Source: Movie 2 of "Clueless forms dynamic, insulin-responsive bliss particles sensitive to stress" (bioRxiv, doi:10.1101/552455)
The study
The authors film living Drosophila ovarian follicles (germ cells surrounded by a layer of somatic follicle cells) to follow Clu, a ribonucleoprotein linked to mitochondrial function, and test how cytoskeleton, diet, insulin and oxidative stress bear on it and on mitochondria.

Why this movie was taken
It is the control without colcemide, a microtubule destabilizer, for a companion movie of treated follicles. Follicles come from a clueless CA06604 female (Clu tagged with GFP) and were dissected into culture medium. They were stained with TMRE, a dye that collects in mitochondria with high membrane potential (used at 1:10,000 for 20 min, not washed out). The single grey channel is taken to be TMRE; the file does not label it. Spinning disk microscope, 60x, room temperature. The caption says one frame per second for 120 s; this file has 50 frames, with a printed clock from 00:00 to 00:49, read as min:s. Scale bar 40 µm.

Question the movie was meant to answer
How do mitochondria behave over this time in follicles not treated with colcemide?

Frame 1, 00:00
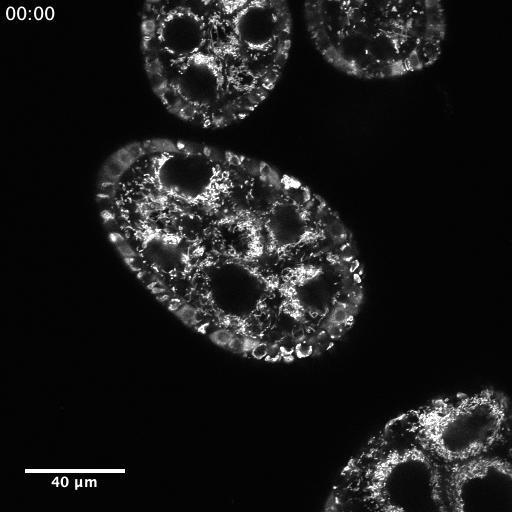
Each follicle is a germline cyst wrapped in a somatic epithelium: normally fifteen nurse cells, joined by ring canals, make RNA, protein and organelles for one oocyte. The nurse cells are polyploid, and their huge nuclei stand out as voids because TMRE gathers in mitochondria, more strongly the higher their membrane potential. In other work, kinesin and dynein carry mitochondria along microtubules, and in nurse cells dynein also glides the microtubules themselves, whose flow sweeps mitochondria through ring canals in bulk (PMC8896832). This untreated control asks how much mitochondria move when microtubules are intact, as the baseline for colcemide.

At the start, the germline mitochondria are polarized and so probably respiring. They appear as short rods and threads, spread through the nurse-cell cytoplasm but densest around several nuclei. In the uppermost follicle, some line up in files between nuclei, which may reflect microtubule bundles, though one still frame cannot show tracks or transport. The oocyte is not clearly identifiable in this plane.

The follicle cells are less uniform. Some hold intensely labelled mitochondria, often curved around the nucleus, while neighbours show only a diffuse haze. Those hazy cells may have lost mitochondrial potential, perhaps from dissection or culture, but uneven dye loading could look similar. Clu-GFP is not visible in this channel, so its particles cannot be judged here.

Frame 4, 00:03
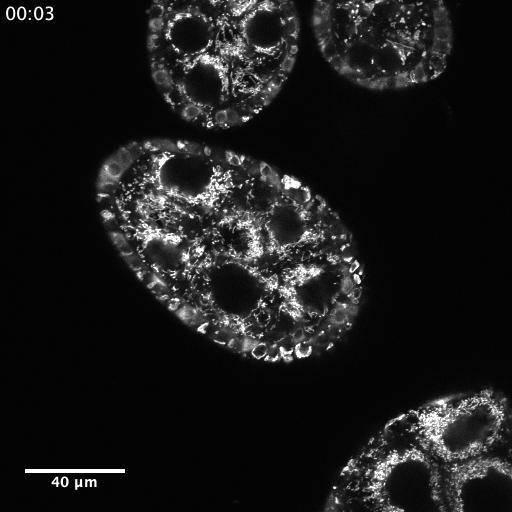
The clearest activity is in the epithelium, where single follicle cells change TMRE state within seconds. In the central follicle, a cell at one end gains a bright cytoplasmic haze outlining its dark nucleus. Along the flank, a cell with bright mitochondria fades to haze, and some hazy cells darken. At the tip of the uppermost follicle, a hazy pair appears by 00:01 and persists. Mitochondria in these cells are probably losing potential and spilling dye into the cytosol, from which it then leaks away. Uneven loading, raised earlier, cannot explain such fast switching, and refocusing is unlikely in the central follicle, where the germline stays in register. Illumination of TMRE-loaded mitochondria is a possible trigger.

Nurse-cell mitochondria keep their potential and their perinuclear clusters. Individual rods shift slightly, but three seconds show no clear long run along a track. The two upper follicles drift bodily by about 3–5 µm, so displacement there is not organelle transport.

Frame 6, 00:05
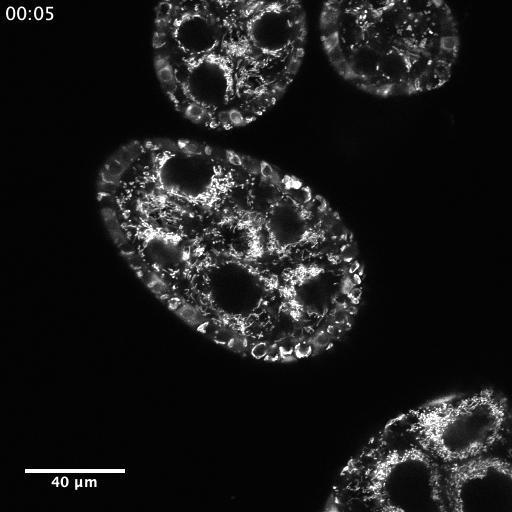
Follicle cells keep losing mitochondrial potential one at a time, and at least one may be recovering. On the flank beside the hazy end of the central follicle, a cell with a compact patch of TMRE-bright mitochondria turns hazy throughout by 00:04 and is already dimmer at 00:05. This is the order expected if its mitochondria depolarize together, release dye into the cytosol, and the dye then leaves.

The end cell that brightened earlier has lost most of its haze, and fine bright mitochondria now stand out around its nucleus. They may be repolarizing and recapturing dye, so the earlier explanation by leakage alone may be incomplete; alternatively, fading haze is unmasking mitochondria that stayed charged.

In the uppermost follicle, one cell of the hazy tip pair nearly doubles in brightness at 00:05. That follicle moves less than 1 µm in the same second, so discharge is likelier than a changed section, although it has not fully settled.

Nurse-cell mitochondria remain polarized and clustered around nuclei, with only local jostling and no clear directed run.

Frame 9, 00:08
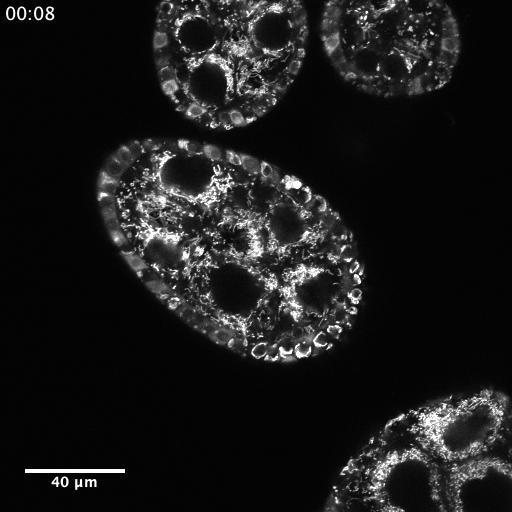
Follicle cells keep switching TMRE state one at a time, and the evidence that some recover is now stronger. On the central follicle's flank facing the uppermost follicle, one cell's dim patch flares at 00:06, spreads through the cell by 00:07 and is fading at 00:08. That flare fits dye released by depolarizing mitochondria, perhaps brightened as concentrated TMRE escapes self-quenching. A cell at the uppermost follicle's tip also flares at 00:06, then dims.

At the central follicle's opposite end, a cell hazy at 00:05 has an intense perinuclear crescent of mitochondria by 00:07, which persists. Fading haze should not make mitochondria brighter, so repolarization and dye recapture now look likelier than simple unmasking there.

New hazy cells appear at scattered sites without a clear wave, suggesting that each cell crosses its own threshold. Nurse-cell mitochondria keep their charge and perinuclear arrangement, jostling without a traceable directed run.

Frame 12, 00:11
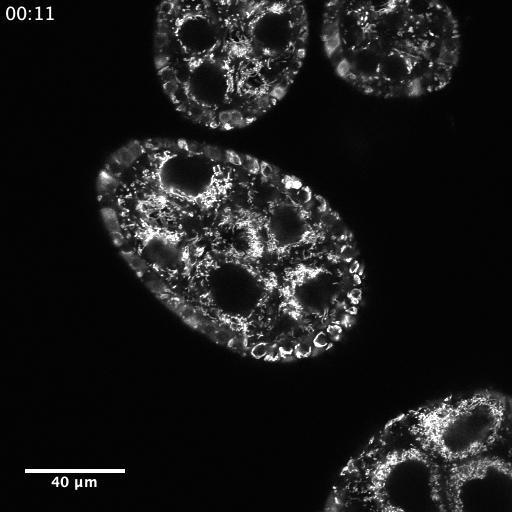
Nurse cells, like follicle cells, now lose mitochondrial charge, but only in part. In the uppermost follicle, the TMRE-bright mitochondria along one side of one nurse-cell nucleus fade by about a quarter between 00:08 and 00:10 and begin to return at 00:11. A separate cluster above the lowest nucleus then drops by a fifth within the second to 00:11. Mitochondria lying between these nuclei keep their brightness and the follicle is nearly still, so local depolarization fits better than a changed section or transport.

On the central follicle's flank facing the uppermost follicle, one follicle cell shows the fuller cycle. Its haze brightens at 00:09, fades at 00:10, and by 00:11 discrete bright mitochondria stand out along its edge. This fits dye release followed by recapture, although unmasking of mitochondria that never discharged remains possible. A cell at that follicle's end becomes hazy at 00:10 and flares at 00:11, while nearby cells are fading.

At the uppermost follicle's tip, one bright cell becomes an evenly hazy pair at 00:09. Follicle cells can stay joined by ring canals, so these may be sisters sharing dye or discharging together; this is a guess.

Elsewhere, nurse-cell mitochondria stay charged and clustered, shifting locally.

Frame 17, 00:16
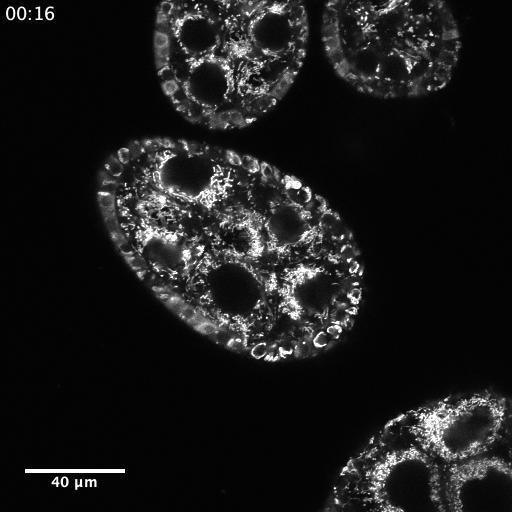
Follicle-cell mitochondria are both discharging and recharging, with the clearest recovery yet at the end of the central follicle nearest the uppermost one. A cell there that was evenly hazy at 00:11 has a TMRE-bright ring around its dark nucleus by 00:12, and the ring persists to 00:16. Recapture of dye by repolarizing mitochondria fits this best. At the opposite end, one cell makes the reverse change: its bright crescent gives way to haze at 00:12, which then dims.

Reversal within seconds argues against simple cell death. Transient opening of the permeability transition pore, known from other cells, could explain it, but nothing here tests that.

From 00:14, several adjacent cells on the flank facing away from the uppermost follicle brighten together. Coupling or shared stress is possible, but with so many cells discharging, neighbours will sometimes coincide by chance.

The two nurse-cell neighbourhoods that discharged in the uppermost follicle now recharge in place: the cluster above the lowest nucleus regains most of its lost label between 00:13 and 00:16. Other nurse-cell mitochondria keep their charge and arrangement, shifting only locally.

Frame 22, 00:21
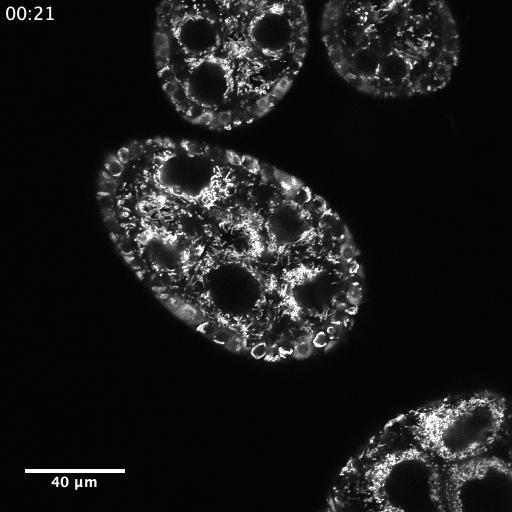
Follicle-cell mitochondria lose charge within about a second, and some regain it within a few. On the central follicle's flank facing the uppermost follicle, the cell with the brightest TMRE patch holds its charge until 00:20, then becomes hazy at 00:21. A ringed neighbour had already gone hazy by 00:17–00:18 and then dimmed. At the far end, the cell that lost its crescent at 00:12 flares into haze again at 00:20 without having regained sharp mitochondria.

On the opposite flank, the cluster that brightened together now falls out of step. One member turns from haze to a sharp mitochondrial crescent by 00:18, which lasts to 00:21, while cells on either side of it flare at 00:17 and 00:18. The flares do not pass steadily from cell to cell, which argues against a travelling signal. Reversal in so many cells probably means their membranes and respiratory chains remain largely functional.

Most nurse-cell mitochondria stay charged around the same nuclei. In the uppermost follicle, however, a small patch beside another nurse-cell nucleus loses label at 00:20–00:21 while its surroundings do not, probably another local discharge. Nurse cells seem to lose charge patch by patch, whereas a follicle cell discharges as a whole.

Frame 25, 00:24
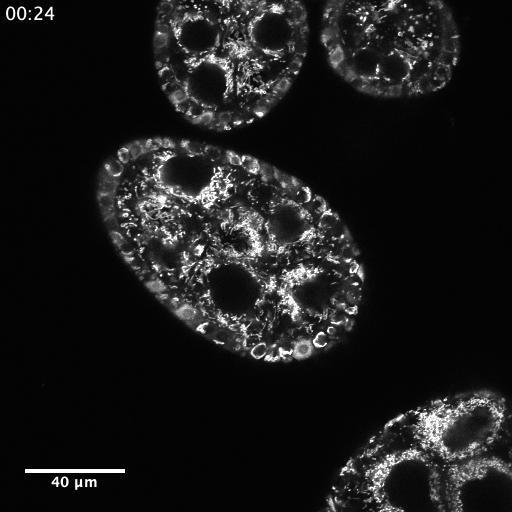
A nurse cell in the central follicle abruptly discharges a whole neighbourhood of mitochondria. TMRE-bright mitochondria crowd its nucleus near the flank facing away from the uppermost follicle at 00:21; at 00:22 their label has fallen by nearly half, in a large patch and a smaller one beside the same nucleus. Neighbouring clusters keep their place and change by no more than a few per cent, so refocusing or transport is unlikely and local depolarization fits better. By 00:24 the label is just starting to return. The loss spares many mitochondria farther away, probably because a nurse cell is too large to discharge as one unit. In TMRM-loaded mouse myotubes, illumination causes similar reversible flickering in discrete domains of the cell (PMC4244163), so light is a plausible trigger here.

Follicle cells keep switching. The cell that went hazy at 00:21 fades by 00:22, while another on the opposite flank becomes hazy. In the small follicle beside the uppermost one, a compact patch brightens at 00:23 and spreads into cell-wide haze at 00:24. Several ringed cells at the central follicle's far end stay charged throughout, so susceptibility differs even between neighbours.

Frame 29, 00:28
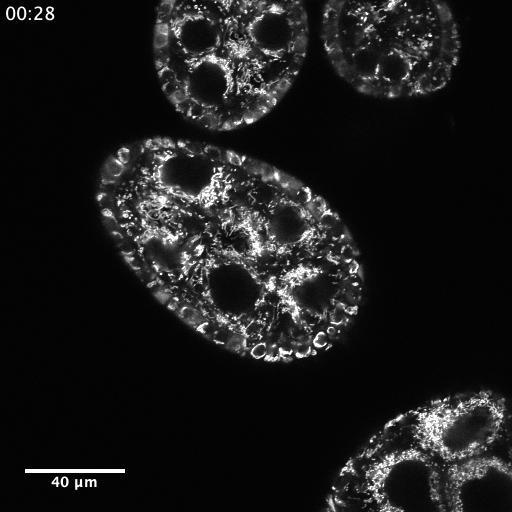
Nurse-cell mitochondria recharge more slowly than they discharged. In the central follicle, the nucleus that lost its surrounding label within a second at 00:22 regains it steadily, recovering about 70% of the loss by 00:28. The label returns in place while neighbouring clusters stay put, so repolarization and dye recapture fit better than mitochondria arriving by transport.

Follicle cells continue both transitions. On the flank facing the uppermost follicle, a cell with ringed mitochondria stays charged until 00:26, then goes hazy at 00:27 just as a cell farther along that flank flares; a few bright mitochondria reappear there at 00:28. Discharging together could mean coupling, perhaps through ring canals, or coincidence. At the far end, a cell hazy since 00:20 dims at 00:27 and shows a sharp mitochondrial crescent at 00:28, so recovery can take many seconds. The hazy cell in the small follicle simply fades, without clear recovery yet.

Between two of the central follicle's nurse-cell nuclei, threadlike mitochondria draw out into roughly parallel files by 00:27. Microtubule bundles could align them, but nothing here labels microtubules.

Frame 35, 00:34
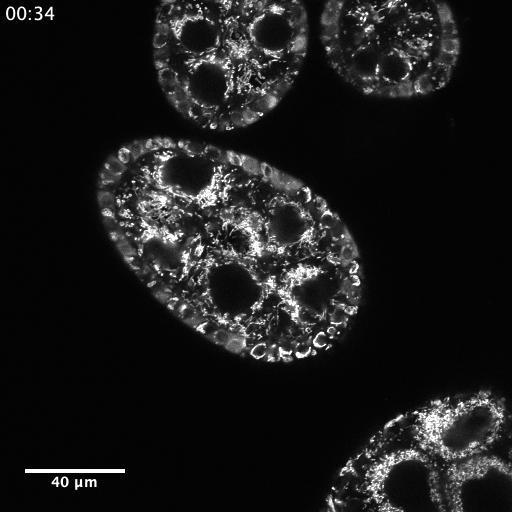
Follicle-cell mitochondria are now spending longer discharged in some cells, and more of the epithelium is hazy at once. At the central follicle's end nearest the uppermost follicle, a cell's haze rises to a peak around 00:31 and dims by 00:34. On the flank facing away, a cell bordering the charged far-end group flares at 00:29 and is still hazy at 00:34, while its ringed neighbours keep their charge. Such persistence means released TMRE need not leave the cytosol within a second or two; it may linger, or repeated discharge may replenish it. In the small follicle, several cells on both flanks are hazier by 00:34, perhaps as light or culture stress accumulates.

In the uppermost follicle, the mitochondrial cluster above and beside the lowest nurse-cell nucleus starts to lose label abruptly between 00:33 and 00:34. Clusters around the neighbouring nuclei do not change, so this is probably a second discharge of the same neighbourhood that lost charge at 00:11, rather than a change of section. Other nurse-cell mitochondria stay charged, and the central follicle's discharged patch has regained most of its label.

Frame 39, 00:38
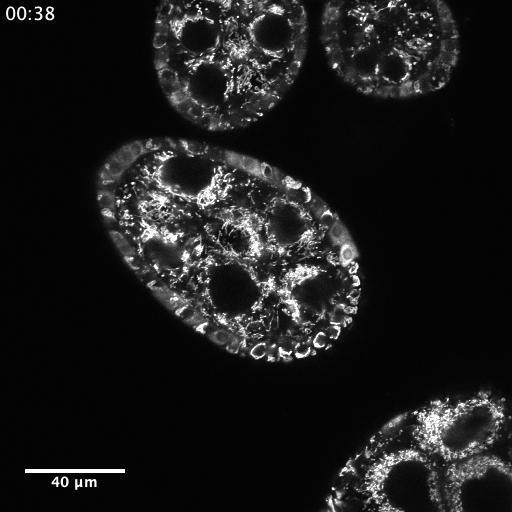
Several neighbouring follicle cells lose charge within a second or two of each other, while recovery continues elsewhere. On the central follicle's flank facing the uppermost follicle, a ringed cell flares at 00:35 beside one already hazy. At the end nearest the uppermost follicle, several adjoining cells with separate TMRE-bright mitochondria give way to even haze around 00:36, still present at 00:38. On the flank facing the small follicle, an already hazy cell beside the charged far-end group flares to twice its brightness at 00:36 and its neighbour brightens by 00:38, with haze now inside the nuclei, as expected if freed dye diffuses through the whole cell. Coupling or shared stress could group them, but so could chance in so active an epithelium, and the sharply ringed cells next door stay charged.

Farther along that flank, a cell hazy at 00:34 fades and regains a compact bright patch at 00:37–00:38, fitting release followed by recapture. A follicle cell in the partly visible fourth follicle also turns from a bright streak to haze by 00:38.

In the uppermost follicle, the nurse-cell cluster around the lowest nucleus completes its loss by 00:35 and has not returned by 00:38. Most other nurse-cell mitochondria remain charged.

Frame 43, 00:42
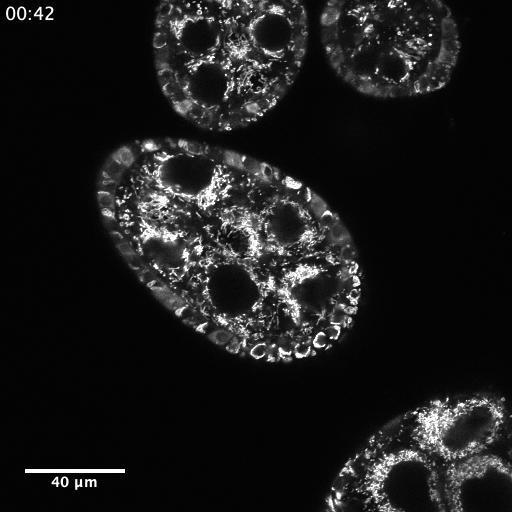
Follicle-cell mitochondria continue to discharge and recharge, and one cell now shows how long released TMRE lingers. The cell that flared beside the central follicle's charged far-end group stays bright at 00:39, dims at 00:40 and is nearly dark by 00:42. Its neighbour fades too, probably because freed dye leaves both cells over a few seconds. Neither has clearly recaptured it yet. Farther along that flank, a cell becomes hazy by 00:41–00:42. On the stretch facing the uppermost follicle, a hazy cell flares at 00:39, and a small bright patch then stands out within fading haze to 00:42, at most a partial recovery.

In the uppermost follicle, two cells on opposite sides of the tip brighten with haze together at 00:39 and remain hazy. Their separation makes direct ring-canal coupling unlikely for this pair; shared stress or coincidence fits better.

The nurse-cell cluster that discharged around that follicle's lowest nucleus is still missing at 00:42, a longer loss than the earlier one, which was returning within a few seconds. Other nurse-cell mitochondria stay charged, shifting locally without a traceable long run.

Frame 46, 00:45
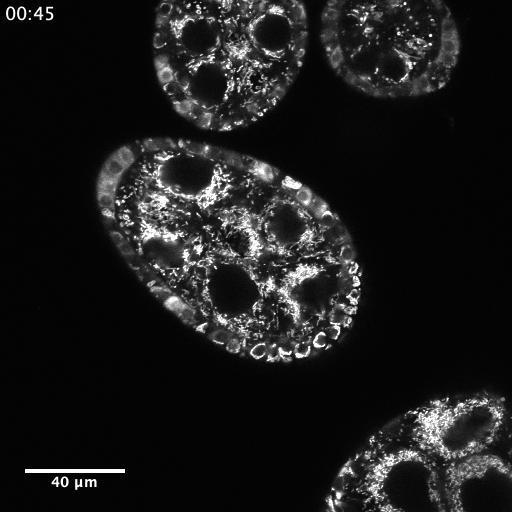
Follicle-cell mitochondria are discharging in several places, and this interval brings more loss than recovery. At the central follicle's end nearest the uppermost follicle, cells at separate sites brighten at 00:44, one of them already hazy, then the cells between them join at 00:45 as a nearly continuous hazy band in place of separate mitochondrial crescents. Filling in from more than one site argues against a front from a single cell, but does not by itself show coupling.

On the flank facing the small follicle, one cell keeps a sharp crescent through 00:43, then turns hazy at 00:44. A nearby ringed cell follows at 00:45, yet the brightly charged cell between them does not change, so proximity alone does not trigger discharge. A cell on the opposite flank also flares at 00:45, and two more become hazy in the uppermost follicle, while one of its hazy tip pair fades.

The far-end ringed cells hold their charge. Most nurse-cell mitochondria stay polarized around the same nuclei, but the cluster lost from the uppermost follicle's lowest nucleus has still not returned.

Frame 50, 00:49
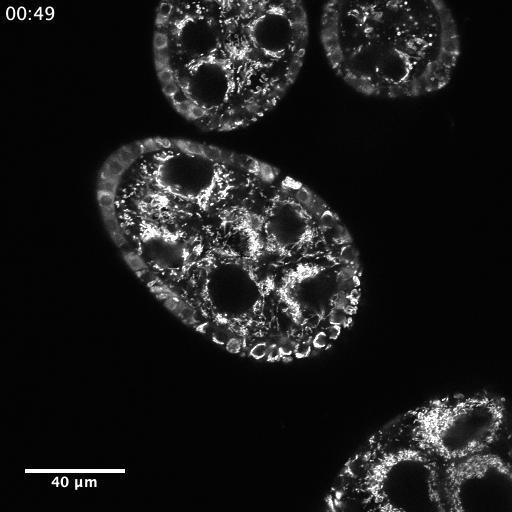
Nurse cells lose and regain charge in separate neighbourhoods at the same moment. In the central follicle, mitochondria at the lower edge of the nucleus nearest the uppermost follicle lose about a fifth of their TMRE label within the second to 00:47 and do not recover by 00:49, while the rest of that rim stays bright. In the uppermost follicle, mitochondria beside one nucleus also fade at 00:47, just as the cluster above the lowest nucleus, discharged since 00:34–00:35, begins to return. Opposite changes in one plane fit local depolarization and repolarization better than refocusing.

Released dye fades from several follicle cells while others discharge. At the central follicle's end nearest the uppermost follicle, the hazy band dims by 00:49, and a bordering cell with separate bright mitochondria flares at 00:47, then turns evenly hazy. On the flank facing away, the brightest hazy cell fades by 00:49 after a brief rebound at 00:47, and threadlike mitochondria stand out in its neighbour. On the opposite flank near the hazy end, one cell gains a bright mitochondrial curve at 00:48. The far-end ringed cells stay charged.

Over these 49 seconds, the control shows mainly local mitochondrial movement and rapidly changing potential; it cannot exclude slower or out-of-plane transport.

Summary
Nurse cells supply organelles and other material to the oocyte, while a somatic epithelium encloses them. TMRE accumulates in mitochondria according to membrane potential, so it reports charge as well as position. From 00:00 to 00:49, most nurse-cell mitochondria stayed polarized around the same nuclei while shifting locally. Several nurse cells nevertheless lost label in one neighbourhood at a time. In the uppermost follicle this happened beside one nucleus at 00:08–00:10, and above another at 00:11 and again at 00:34–00:35. In the central follicle, label beside one nucleus fell by nearly half at 00:22, regained about 70% of the loss by 00:28 and nearly all by 00:38; another patch dropped at 00:47. Neighbouring clusters did not change.

Follicle cells were less steady still. From 00:01, sharp mitochondria in single cells gave way within about a second to cell-wide haze, probably dye released by depolarization, which faded over seconds. Several cells later showed sharp mitochondria again (00:12, 00:18, 00:28), fitting repolarization. By 00:49 haze occupied much of the central follicle's end nearest the uppermost follicle, while most ringed cells at its far end remained charged.

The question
In these untreated follicles, nurse-cell mitochondria move continually but mostly over short distances. Their fine pattern keeps a correlation of only 0.64–0.84 after 10 s in four germline regions; in the authors' colcemide movie it is still 0.91–0.96 after 13 s. Tracked mitochondria moved a median of about 0.4 µm in 5 s, against about 0.1 µm in nearly 7 s with colcemide, and about 5% of 5-s track segments were nearly straight moves over 1.2 µm, against 0.3%. This supports microtubule-dependent movement. The short runs could be motor transport or flow, and some may be linking errors in crowded cytoplasm; I could not follow a long run.

Slow, sparse or out-of-plane transport could be missed, and early drift of the upper follicles (00:01–00:05) obscures movement there. The comparison rests on one movie per condition, with different follicles and dye brightness. Potential also changed rapidly, so a control follicle is not uniformly stable in TMRE.

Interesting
1. Follicle-cell mitochondria discharge and apparently recover within seconds. Illumination of TMRM-loaded mouse myotubes causes reversible flickering that a pore inhibitor suppresses (PMC4244163), so light-triggered pore opening is plausible. I am fairly confident about release, moderately about recovery, and unsure of the cause. Follicle-cell brightness varied about four times less in the colcemide movie, but dye loading and illumination may differ. Varying light and TMRE dose, adding pore inhibitors, and imaging a potential-independent marker would test it.

2. Adjoining cells sometimes discharge close together (00:36, 00:44–00:45), yet across the movie neighbours in the central follicle discharged in the same second no more often than chance predicts. Coupling through gap junctions or ring canals, which join follicle cells (PMC2631599), is therefore not needed to explain it, though a weak effect could be missed. Longer recordings, with junctions blocked or one cell discharged by laser, would settle it.

3. Nurse cells lose charge in only one mitochondrial neighbourhood at a time, and one neighbourhood did so twice. Large cells may confine depolarization to local mitochondrial groups. Unchanged neighbouring clusters make a focus change unlikely, so I am fairly confident. Local photostimulation with a potential-independent marker could test how far each discharge spreads.

